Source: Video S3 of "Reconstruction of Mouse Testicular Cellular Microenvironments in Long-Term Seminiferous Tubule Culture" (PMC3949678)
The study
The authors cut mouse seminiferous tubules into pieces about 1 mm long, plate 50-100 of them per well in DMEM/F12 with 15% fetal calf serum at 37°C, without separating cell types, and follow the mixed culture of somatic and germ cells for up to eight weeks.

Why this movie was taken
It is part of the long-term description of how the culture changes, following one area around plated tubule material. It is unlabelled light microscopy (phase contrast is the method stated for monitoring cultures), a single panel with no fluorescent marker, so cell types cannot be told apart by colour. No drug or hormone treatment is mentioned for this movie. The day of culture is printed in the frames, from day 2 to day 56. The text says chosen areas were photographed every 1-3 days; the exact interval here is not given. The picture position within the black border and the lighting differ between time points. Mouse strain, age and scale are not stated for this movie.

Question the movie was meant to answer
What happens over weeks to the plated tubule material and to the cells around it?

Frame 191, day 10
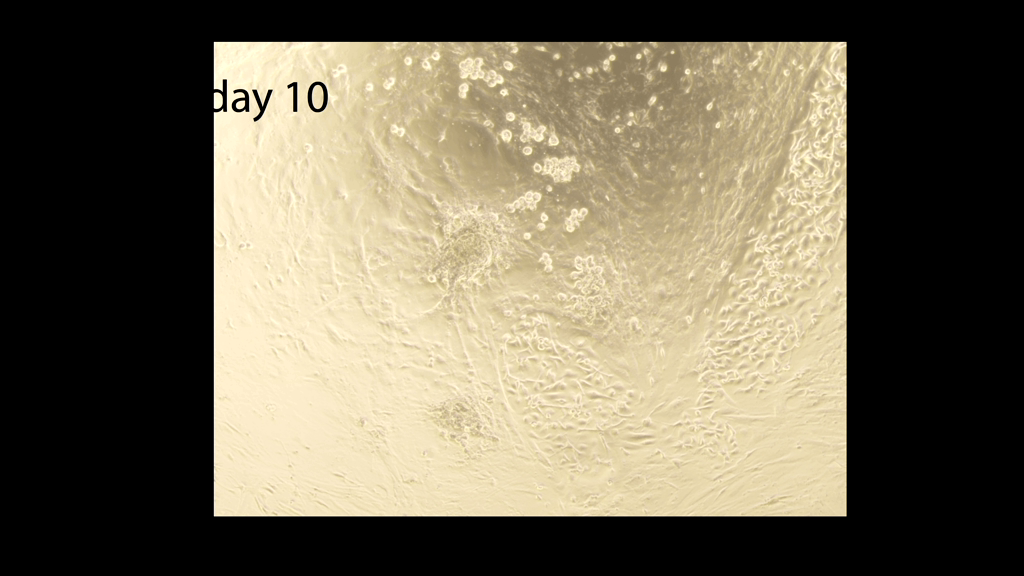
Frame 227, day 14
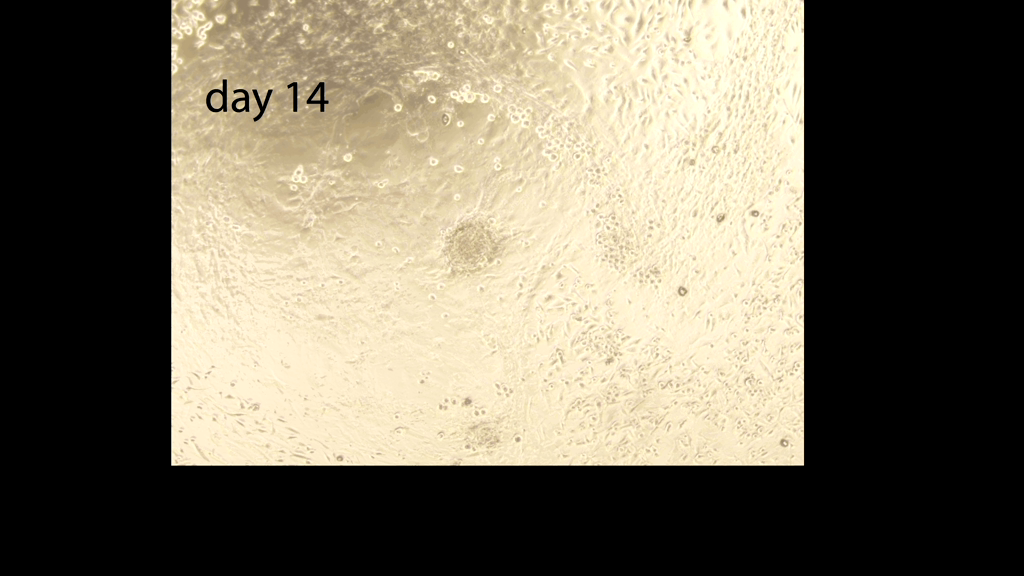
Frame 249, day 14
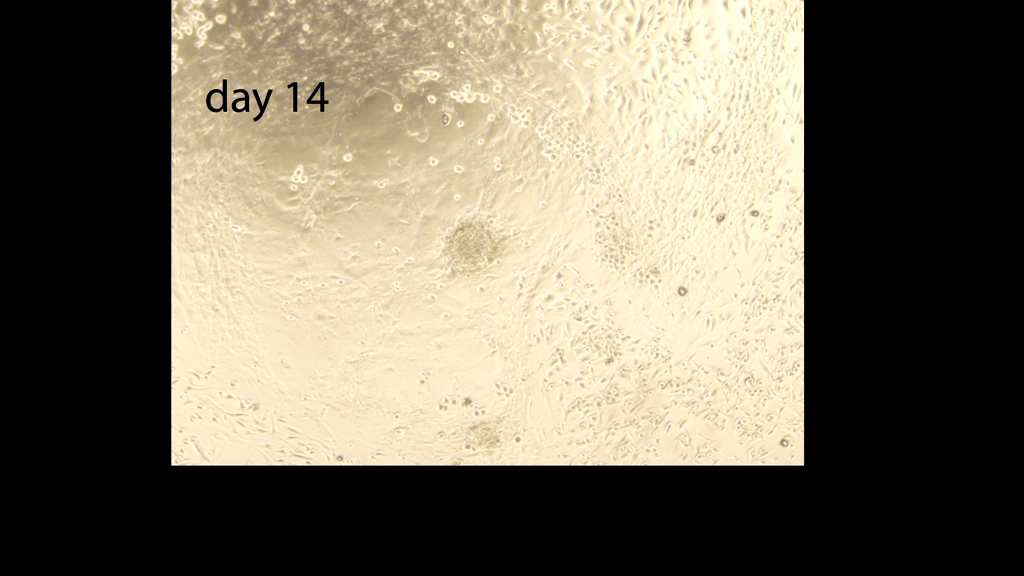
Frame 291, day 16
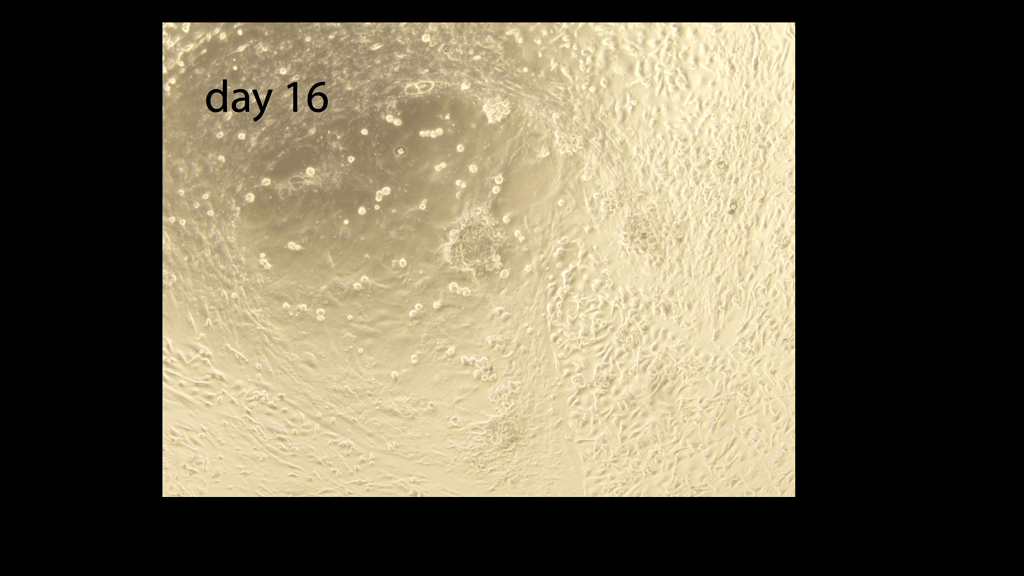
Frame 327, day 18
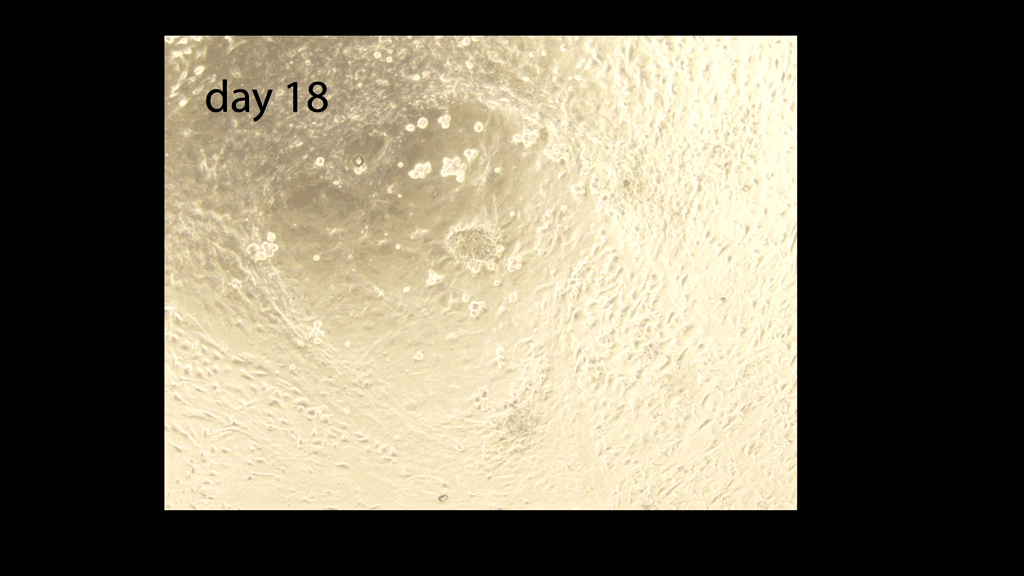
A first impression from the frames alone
A smooth oval area persists for weeks and is skirted rather than filled by dense cells. Seen: a smooth region with cells curving around it is visible near the remnant at day 10, is distinct by days 15-16, appears as two smooth basins separated by a ridge at day 24, and is one arched area at days 26-30. Dense elongated cells pile up around it although the surrounding sheet is crowded. Known: fluid-transporting epithelia, including cultured Sertoli cells, can form domes. Inference: it could be a very thin epithelial-like (perhaps Sertoli) sheet or a low fluid-filled dome excluding fibroblast-like cells, and the two basins may be merging domes. It could also be thin cover left by cells retracting into the rim. Well shading lies over part of it, but the curved cellular margin is independent of shading.

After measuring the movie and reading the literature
Smooth patches beside a contracting cell cluster
In a weeks-long culture of mouse testis cells, smooth patches with curved edges lie beside a tissue remnant and are overrun as the nearby cell sheet gathers into a cluster, most likely because that sheet is contracting, although neither the cause nor the height of the patches could be tested.

Pieces of mouse seminiferous tubule spread into a cell sheet, which later gathers into clusters and cords. The first reader saw a smooth oval beside a remnant, persisting from day 10 to day 30 and skirted by dense cells, and suggested a Sertoli sheet or fluid-filled dome.

Three tests that would settle the cause cannot be run: short-interval imaging of this area, height, and cell markers. What follows on cause is inference.

Smooth patches with curved margins are real. Texture in a box upper-right of the remnant was below that of the band above on 9 of 9 stills from day 14 to day 28, five of them matched in brightness (for example 24 against 50 on day 16). Shading moved independently of the tissue, and the day 24-30 basin survives brightness correction. Against this, the overexposed sheet on the right often measures as smooth or smoother.

One persistent oval is not shown. Mask overlap is 0.09 between days 10 and 14 and 0.20-0.23 around day 24. On days 14-21 the largest patch lies left of or above the remnant; a right-hand basin appears by days 24-26. However, on days 28-30 a left-hand sparse zone is as large or larger, total smooth area rises again, and the remnant itself may have moved, so I do not claim a clean change of side. What is clear is that the right-hand patch is not spared: its low-texture share falls from 0.47 on day 28 to 0.04 on day 32, and the dense mass is a compact cluster by day 37.

Beside a cluster or remnant, similar areas appear in 2 of 5 other movies (S1, S7), and related ones in 2 more (S2, S8), by eye. Only S2 shows a tear and a bunching edge directly; my area measure there was weak.

Contraction and retraction of the sheet is the best explanation, about 75%. The source paper describes tearing, a retreating smooth-muscle-actin frontier, Sertoli cells in thinner areas and compaction, though not this oval. Figures 2, 6 and 7 were opened; none is the S3 series. The nearest outside paper, PMC10008632, describes contraction opening a hole in a smooth-muscle sheet that then forms a cluster.

A dome is not excluded: the interior scored slightly less sharp than the sheet on the right, but exposure differed. Nothing seen demands one, as the patch is open on its lower side. This looks like an ordinary case of a known kind, in one culture area.

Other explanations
(a) Fluid-filled dome: about 7%. For: rounded outline, smoothness, sub-basins. Against: lower side is open and merges with smooth sheet; no roof is shown. Height untested; my focus ratio (inside 0.51-0.64; outside boxes 0.34-0.91) sits lower inside than in the right-hand sheet on 6 of 6 days measured (a slight point for a raised or blurred area), but not consistently against the band above, and exposure differs.
(b) Areas thinly covered from the start and never densely colonised: about 15%, mainly days 10-18.
(c) Shading, focus or compression artefact: about 3% for days 24-30; shading moved independently.
(d) As to the floor, flat low-density cells, possibly Sertoli cells, fit either contraction or (b); Fig. 6B shows WT1 cells at lower density, but S3 has no marker.

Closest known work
PMC10008632 (opened, passages): nearest outside paper. Smooth-muscle sheets: contraction opens a hole, early on it may be partly covered by strained cells, the layer retracts to an aggregate that rounds into a cluster. Same: hole or thin area, curved edge, then cluster. Differs: pure smooth muscle, hours to a day, no tubule remnant.
PMC3949678 (source, opened): reports tearing, retreating aSMA frontier and cluster formation; does not describe this oval.
PMC7369266 (opened by word search): Sertoli primary culture; no match for dome, blister, fluid-filled.
Abstracts only: PMC13469578 (holes in MDCK monolayers), PMC10690596 (epithelial domes), PMC3610873 (testicular cords).
Left as new: only that smooth, curved-edged patches precede cluster compaction over weeks in one testis culture area.

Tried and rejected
A focus ratio as a dome test (not decisive); line profiles across the rim (noisy before day 24, clear days 24-30); S2 low-texture area as a measure of opening (fails to register the visible starting hole). Three searches gave no direct account of domes in Sertoli culture, which does not show it is unknown. My earlier statement that the largest patch sits right of the remnant on days 26-30 is withdrawn. 'Merging domes' is unneeded; 'persists from day 10' is unproven.

